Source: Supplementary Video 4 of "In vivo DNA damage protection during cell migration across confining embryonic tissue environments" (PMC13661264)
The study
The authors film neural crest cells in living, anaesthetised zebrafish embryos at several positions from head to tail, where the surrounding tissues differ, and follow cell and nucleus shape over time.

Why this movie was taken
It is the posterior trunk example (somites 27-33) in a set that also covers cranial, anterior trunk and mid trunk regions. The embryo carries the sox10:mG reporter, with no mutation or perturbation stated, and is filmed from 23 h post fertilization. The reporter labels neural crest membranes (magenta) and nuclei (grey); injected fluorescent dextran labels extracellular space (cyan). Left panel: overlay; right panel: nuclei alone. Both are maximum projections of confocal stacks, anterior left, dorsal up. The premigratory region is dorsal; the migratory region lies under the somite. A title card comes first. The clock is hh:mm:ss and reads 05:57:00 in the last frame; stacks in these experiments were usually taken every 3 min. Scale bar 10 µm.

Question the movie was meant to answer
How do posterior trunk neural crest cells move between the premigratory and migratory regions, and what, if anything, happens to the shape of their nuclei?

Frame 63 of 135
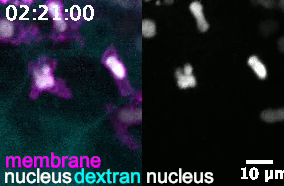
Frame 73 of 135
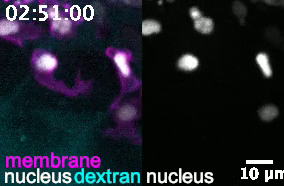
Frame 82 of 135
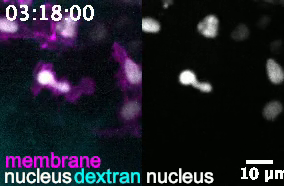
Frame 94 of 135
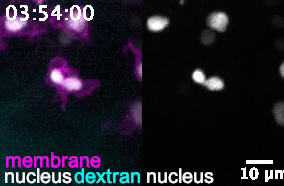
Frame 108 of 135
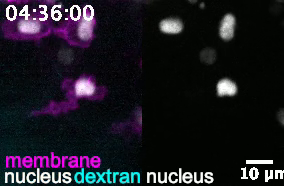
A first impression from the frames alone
Nuclear contents shuttle back and forth through one waist before a fast all-at-once transit. Seen: from 183 min a lobe on a thin stem enters the process. The rear lobe shrinks by 207-219 min, refills by about 228 min, shrinks again at 234 min, and is almost empty at 240 min. By 252 min the nucleus is a single block. Known: confined nuclei usually move through a pore progressively or hour-glass once. Inference: the nucleus behaves as if it had two stable states, set by nearly balanced front and rear forces or by a pulsing constriction, and then tips quickly. The reversal of flow is the unusual part.

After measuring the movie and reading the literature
Squeezed nucleus slips back before passing a gap
In a living zebrafish embryo, the nucleus of one migrating neural crest cell appeared to push more than half of itself past a narrow waist, slide partly back within about ten minutes, and then go through.

First, the limits. The decisive test, lobe volumes in 3D, cannot be run on a projection. The reversal was measured in one nucleus of one, and a full cycle was seen in none of three other movies, which were sampled by eye and partly too coarsely to catch it.

Trunk neural crest cells migrate through spaces narrower than their nuclei. Here one nucleus spends about an hour as a dumbbell, a bright rear lobe joined to a front lobe by a thin neck. I cut it at the neck and measured both sides. The rear share of projected signal falls from 0.91 at 183 min to 0.37 at 216, climbs to 0.62 at 225, stays near 0.57 to 231, and falls to 0.25 at 237. Three thresholds agree on these turning points. Rear area goes 18 to 32 to 13 square micrometres while the front goes 34 to 22 to 38, against a cut error of about 1. From 201 min the total varies with a CV of about 3%, and the projected axis is steady from 204 to 234 min. A tilt would not easily do that. Against this stand a 10% dip in total signal at 228 min, a saturated rear lobe and an unsteady share before 195 min.

The picture of a two-state nucleus that tips is not supported. The share lingers near one half at 204-210 and 228-231 min, and the last measured step is only about one and a half times the fastest earlier one. The neck shows no consistent width change during the reversal, though one-pixel changes occur, and it vanishes between 237 and 240 min. The plain reading is stall, slip and retry. Its cause is untested, because no motor or cytoskeleton is labelled; a thin ventral filament near the neck at about 225 min is only a coincidence in time.

The same nucleus had earlier entered a ventral process and withdrawn. One mid-trunk nucleus also withdrew a lobe, apparently before division. Neither is a full cycle at one waist. None was seen in Video 7 or in the anterior trunk.

The source paper reports repeated cycles of deformation and recovery by circularity. I found no mention of backflow, but its figure images and Supplementary Figs 1 and 2 were not seen. Retreat before success is already known in microfluidic constrictions, and to-and-fro passage in compliant channels. What is left is one in vivo, lobe-resolved example of a known behaviour, worth checking in the authors' 3D stacks.

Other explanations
(1) Rotation or depth change mimics refilling. For: one projection, saturation, a 10% drop in total at 225-228 min. Against: lobes change oppositely, 201-237 min total CV is about 3%, and the projected axis is nearly steady from 204 to 234 min. About 0.1; not excluded without 3D. (2) The waist slides along the nucleus. Waist moves about 6 px (2 um) from 85 to 95; a neighbouring nucleus moves about 4 px in the same direction, so relative shift looks small, but that neighbour may itself migrate. About 0.1. (3) Bistability with a snap. For: last measured step is the fastest. Against: the share stays at 0.53-0.59 for three frames (204-210 min) and at 0.57-0.58 for two (228-231 min). One cycle cannot test it. About 0.1. (4) Pulsing constriction. For: one-pixel width changes at some thresholds, and waist loss at the end. Against: no consistent width change at threshold 80 (1.9-2.6 um). Pixel size 0.38 um cannot exclude it. About 0.2. (5) Splice or repeated frames: frame differences all non-zero. Not supported. (6) Two nuclei or division: one connected object, later a single block. Not supported. Probabilities overlap, because 3 and 4 are causes of a real reversal and 1 and 2 are ways of not having one.

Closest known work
Nearest: PMC5896979, passages opened: nuclei that enter a microfluidic constriction and move back out are scored as failed attempts, and one cell 'moved back and forth as it struggled to pass through the constriction'. Same: retreat then success at one constriction. Differs: cancer cells in a rigid device, no lobe measurement. PMC11338266, passages opened: cancer cells pass to and fro through compliant channels, reversible nuclear deformation, pulling/pushing model; differs in describing complete transits in the passages read. PMC9395190, passages opened: oscillating force dipoles either side of the nucleus, some cells move back and forth; a possible driver. PMC13661264, source. PMC11894099 and PMC9376816: search listing only, not opened. Left as new: only an in vivo, lobe-resolved example in one neural crest cell.

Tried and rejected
Bistable snap-through: not supported, but not testable with one cycle. Rotation or focus artefact: unlikely, not excluded. Splicing: none found. Waist pulsing: no consistent change, limited by pixel size. Drift registration of the overlay panel gave shifts up to 3.4 px in frames 94-96, while a neighbouring nucleus moved about 1 px; the registration is probably pulled by the cell itself and was not used. Automatic splitting fails after frame 95 and those values are not used.

